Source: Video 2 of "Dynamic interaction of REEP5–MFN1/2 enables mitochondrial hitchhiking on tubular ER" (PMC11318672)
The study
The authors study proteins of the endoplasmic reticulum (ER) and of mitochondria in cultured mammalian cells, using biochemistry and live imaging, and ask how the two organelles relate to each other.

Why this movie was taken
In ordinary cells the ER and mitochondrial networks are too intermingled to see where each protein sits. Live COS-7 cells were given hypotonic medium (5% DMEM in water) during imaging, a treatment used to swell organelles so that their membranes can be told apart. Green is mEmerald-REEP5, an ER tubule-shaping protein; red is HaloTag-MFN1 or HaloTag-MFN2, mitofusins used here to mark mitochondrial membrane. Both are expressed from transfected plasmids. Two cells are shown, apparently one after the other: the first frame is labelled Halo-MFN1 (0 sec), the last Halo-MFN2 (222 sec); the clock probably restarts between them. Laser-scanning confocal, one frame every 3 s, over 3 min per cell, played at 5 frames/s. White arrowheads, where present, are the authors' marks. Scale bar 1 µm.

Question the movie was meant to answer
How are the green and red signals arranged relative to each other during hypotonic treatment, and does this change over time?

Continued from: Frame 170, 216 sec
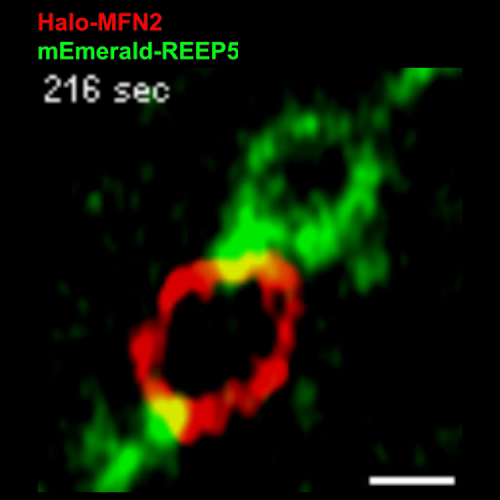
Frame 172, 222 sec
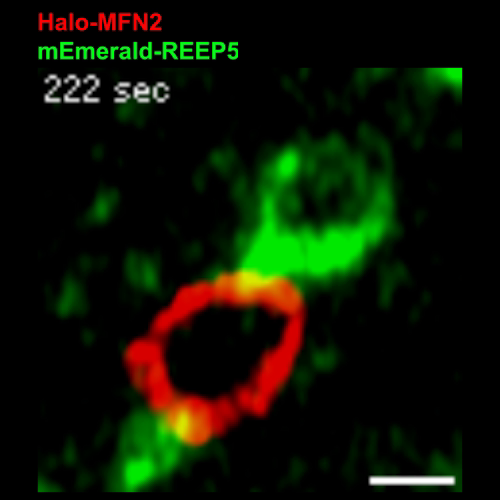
The mitochondrion stays swollen and oval, and ER still holds it at two opposite sites at the end of the recording. The MFN2 ring is about 2.4 by 1.8 µm and unbroken, so it has neither burst nor rounded up again. The REEP5 cap persists, while the opposite contact thins at 219 s and broadens at 222 s next to ER that shifts between frames. That fits a flexible attachment, though focus could also vary the overlap. The authors' arrowhead, added to the held last image, marks the contact on the vesicle side.

Two dense REEP5 masses on the vesicle's mitochondrion-facing side draw together until only a narrow seam separates them. They could be tubules packing together or a thickened wall section; fusion is not shown. The vesicle's far wall dims and faint REEP5 enters its centre, probably because the section cuts nearer its surface.

In both cells, swelling turned intermingled signals into mostly separate compartments meeting at limited, mixed patches. This favours tethered contacts, but cannot exclude some mitofusin in ER membrane or restricted continuity there.

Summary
Water entering these COS-7 cells probably inflated mitochondria and ER, turning intermingled membranes into mostly separate compartments. At 0 s, REEP5 traced a connected ER network, with MFN1 or MFN2 overlapping its dense regions. Both labels faded together several times (MFN1 cell 3–9 s; MFN2 cell 12 and 27–39 s) and then returned, so these were focus changes rather than membrane loss.

In the MFN1 cell, a rounded mitochondrial body appeared by 15 s, and REEP5 formed vesicle-like rings from 138 s. Between 219 and 237 s the mitochondrion moved about 2.5 µm with ER still attached. By 240 s, MFN1 formed a hollow ring about 2.2 µm wide, held by ER at discrete sites through 264 s. In the MFN2 cell, two lobes at 42 s became one ring by 69–72 s, and the adjoining ER enclosed dark spaces from 69 s and looked clearly like a vesicle by 126 s. The ring stayed near 2.2 µm to 150 s, then became oval, about 2.4 by 1.8 µm, with ER touching two opposite sides. The surrounding ER became bulges and scattered remnants, although recurring faint strands suggest incomplete fragmentation. In other work, luminal protein stopped moving between swollen ER units after about 5 min in water, reversibly [PMC6733880].

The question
REEP5 and mitofusin overlap broadly at first (MFN2 at 9 and 42 s), but swelling restricts their mixing to patches. MFN1 at 240–264 s and MFN2 at 126–222 s encircle mitochondria, while REEP5 mostly outlines neighbouring ER. REEP5 is clear on about a fifth of the MFN2 ring and a third to a half of the MFN1 ring, partly from blur. The cap on the MFN2 ring persists as the mitochondrion moves; the contact opposite weakens and returns.

The movie answers the arrangement and its change clearly in the later frames, but only partly explains the contacts. Separate membranes held by tethers fit best. Confocal blur cannot exclude mitofusin in ER membrane, REEP5 on mitochondria or local continuity, and one region per cell cannot show how general this is.

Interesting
First, mitochondria may swell before the ER does. In the MFN1 cell the rounded mitochondrial body precedes the first ER ring by about two minutes, but in the MFN2 cell dark-centred ER appears as the ring completes at about 69 s. Confidence in any order is low because focus varied; fast volumetric imaging with matrix and ER-lumen markers would test it.

Second, the MFN2 ring swells fast, levels off, then narrows along one axis without lasting rupture. The levelling could mean balanced water flow or a membrane limit, but organelle vesicles in swollen COS-7 cells, mitochondrial ones included, can exceed 3 µm [PMC11069511], so 2 µm is no general ceiling. The narrowing could be ER pulling, volume loss or a tilted section. The shape change is fairly certain in this section, its cause is not. Membrane-tension and inner-membrane reporters, with graded osmotic steps, could separate these.

Third, REEP5 is densest on the vesicle's mitochondrion-facing side at 222 s. Curved tubules may survive there, or the contact may retain REEP5. A bleaching movie from the same study supports retention: in mitofusin-lacking cells, REEP5 lingered at a contact after the adjoining ER was bleached when MFN2 was restored, but not without it, and the general ER protein Sec61β was lost either way. That is one example per condition, so confidence is moderate for the asymmetry and still limited for its cause. Quantified bleaching recovery in this setting and correlative electron microscopy would test it.

